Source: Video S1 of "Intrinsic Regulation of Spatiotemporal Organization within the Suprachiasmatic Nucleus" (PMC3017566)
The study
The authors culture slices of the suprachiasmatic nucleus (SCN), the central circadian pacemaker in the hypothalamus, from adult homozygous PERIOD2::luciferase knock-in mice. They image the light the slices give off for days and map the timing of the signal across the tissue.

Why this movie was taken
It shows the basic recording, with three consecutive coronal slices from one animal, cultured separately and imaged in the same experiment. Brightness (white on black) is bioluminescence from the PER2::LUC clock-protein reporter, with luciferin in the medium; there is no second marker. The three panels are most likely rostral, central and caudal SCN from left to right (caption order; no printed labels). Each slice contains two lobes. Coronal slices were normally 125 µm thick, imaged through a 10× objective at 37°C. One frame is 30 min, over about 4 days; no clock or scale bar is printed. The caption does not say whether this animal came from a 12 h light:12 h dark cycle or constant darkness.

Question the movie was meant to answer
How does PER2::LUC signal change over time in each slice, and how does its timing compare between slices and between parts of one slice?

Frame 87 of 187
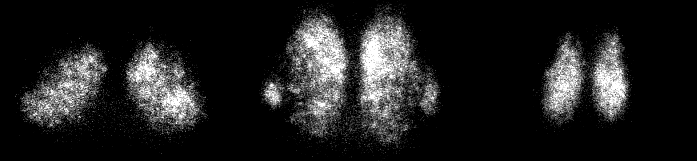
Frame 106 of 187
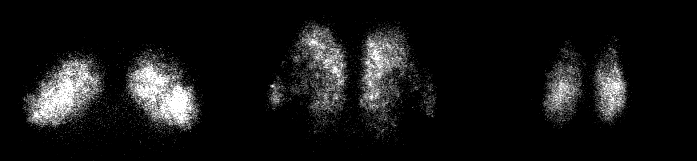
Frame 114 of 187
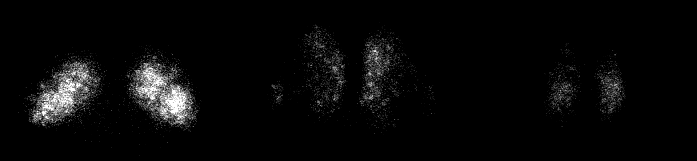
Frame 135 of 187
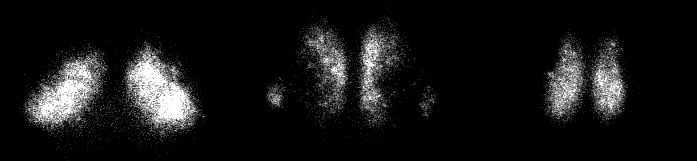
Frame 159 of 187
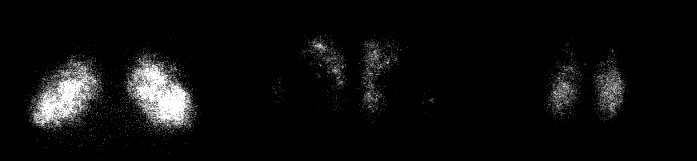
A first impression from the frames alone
Central signal loss is regional and nearly mirror-symmetric, leaving arcs around a dark ventrolateral zone. Seen: at frames 91-101 both lobes already have weak ventrolateral tissue. By 133-149 each lobe is a dorsal-to-medial arc with a concave lateral boundary, roughly mirrored across the midline, and by 181-187 mainly medial strips remain. Random slice damage or luciferin decline would not readily produce matching shapes on both sides. Known: the SCN has ventral/core and dorsomedial/shell populations. Inference: the dark zone may be a core-like population that is more vulnerable in adult culture or loses PER2::LUC output, while shell-like cells keep cycling. A symmetric difference in slice thickness or oxygen supply is an alternative.

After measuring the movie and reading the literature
Clock-core tissue goes dark while surrounding shell persists
Over four days in culture, the ventrolateral part of one central brain-clock slice lost nearly all of its clock-protein light on both sides, while a dorsal-to-medial arc kept glowing for longer; the one slice cut in another plane also lost its lateral tissue on both sides.

The tests that would settle cause cannot be run: no staining or viability marker exists for these slices. What follows is therefore a firm observation with a provisional anatomical reading.

The suprachiasmatic nucleus has a shell rich in vasopressin (AVP) cells and a core containing VIP cells. The first reader saw the central slice fade regionally, leaving two mirrored arcs. That is correct in the one central slice, in both lobes. From the second to the fourth daily peak, medial strips kept 61-69% of their light and ventrolateral tissue 6% and 2%. Because the arcs saturate, I compared the unsaturated flanks: medial 0.83-0.85 against 0.02-0.08 on the rise. Pixels matched for starting brightness differed at least 13-fold in all six rising-flank bins. Over half of central pixels fell below a tenth, against 0.6% in the rostral slice and 2.9% in the caudal.

The one horizontal slice repeats lateral loss in both lobes: 7-14% kept, against 49-60% medially and no net change in the rostral nodes.

The paper's staining of other slices suggests an identity. AVP in a central slice forms a dorsal-medial arc with lateral clusters around an AVP-poor hollow, the plan of the surviving light. In the horizontal plane VIP lies laterally. The match is by eye, and many central cells carry neither peptide. I put an anatomical boundary at 0.6.

Several results pull the other way. Caudal tips of the horizontal slice faded as much as lateral tissue when counted from the first cycle, and the rostrum fell sharply before recovering slightly. In the saturated peak window loss followed distance from the edge (rho 0.56), though not on the flanks. Displacing one lobe by 40 pixels still left r at 0.46-0.59 on the flanks, so part of the mirror match is a simple medial-lateral gradient. The right satellite barely outlasted right ventral tissue, and dorsal tissue also dimmed by the end. Tissue condition rather than cell type remains a serious rival (0.3).

Death, lower transcription and lost network drive are all untested. Residual ventrolateral light still peaks, 1-2.5 hours before the arcs, so the zone is nearly dark, not shown to be arrhythmic.

The authors report a dimmer, lower-amplitude central zone but plot no regional brightness over days; Figures 2 and 3 concern phase and waveform. Ten searches and the passages read found no core-selective fading in wild-type adult slices; the searches cover titles and abstracts only. What is left as new is the progression, in one slice per plane.

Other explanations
1. Poor health or death set by tissue condition (cut optic afferents, oxygen, thickness, distance from the midline) rather than by cell type; about 0.3 as the whole account. For: total light falls; nothing shows dark cells are alive; the caudal tips of the horizontal slice also fade; part of the mirror match is a simple medial-lateral gradient; peak-window loss follows edge distance (rho 0.56). Against: on the flanks the thin medial margin survives while interior ventrolateral tissue fails (0.83 against 0.056 and 0.44 against 0.021), and satellites lateral to the dark zone outlast it. Not cleanly separable from core vulnerability.

2. Display floor, 8-bit clipping or saturation; below 0.05 as the whole account. Background is exactly 0, so final blackness is exaggerated, but matched-brightness flank bins and the horizontal slice (lateral 0.05-0.16, medial 0.68-1.21) still differ. The rostrum is weaker support than I first wrote: it rises from cycle 2 to 4 (17.5 to 22) only after falling from 62.

3. Luciferin decline or focus; below 0.05. A common factor cannot give over 10-fold regional differences in one dish; a curling slice is not excluded but would have to act on both lobes of two slices.

4. Phase sampling; about 0.01. Each region's own peak was used; timing differs by about 1-2.5 h.

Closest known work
Nearest: PMC3017566 (source, opened). Same: dimmer, lower-amplitude lateral central zone. Left as new: that zone falls progressively to near darkness by cycle 4 while neighbouring tissue persists.
Opened, selected passages only:
- PMC4489020: PER2::LUC shell and core separated by location, fitted over three cycles; phase, no core fading in the passages seen.
- PMC9578605: Per2::dLuc in horizontal rat SCN; regional period, core overlaps a long-period rostrolateral region; no regional loss seen.
- PMC4159586: PER2::LUC spatial clusters in long-term slices; VPAC2-null slices damp; no core-selective wild-type fading seen.
- PMC6170461: adult Per2 rhythm lasts about 20 cycles in whole-slice records, so loss by day 4 is not inevitable.
- PMC5428822: in rat, low glucose inhibits dorsal/AVP neurones more, the opposite direction.
- PMC4596014: opened, no match for the search words.
Abstract only: PMC10839010 (stably oscillating cells mainly in dorsal shell), PMC6301697 (pixel-level rhythmicity, neonatal and adult; could hold related maps).

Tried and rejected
- Same animal in Fig S4A? Outlines look alike, but relative panel sizes differ and those slices were imaged 48 h then given colchicine; treated as different.
- Saturated peak ratios: replaced by flank windows.
- Clipping, starting brightness and frame duplication rejected as main cause; edge shrinkage rejected on the flanks only.
- Energy shortage: PMC5428822 points the opposite way.
- Withdrawn from my first report: "at least tenfold in every bin" (false for the peak window); "caudal left lobe 0.45" (box misplaced); the rostrum as decisive against clipping; whole-lobe rostral 0.87/0.83 (box cut the top of the tissue), replaced by a check.
- Rostral sub-region boxes of a check fell partly off tissue and are not used. Checks crashed or were truncated; a check replaces their symmetry results.
- Pixel registration to AVP staining was impossible (figures not in the sandbox).

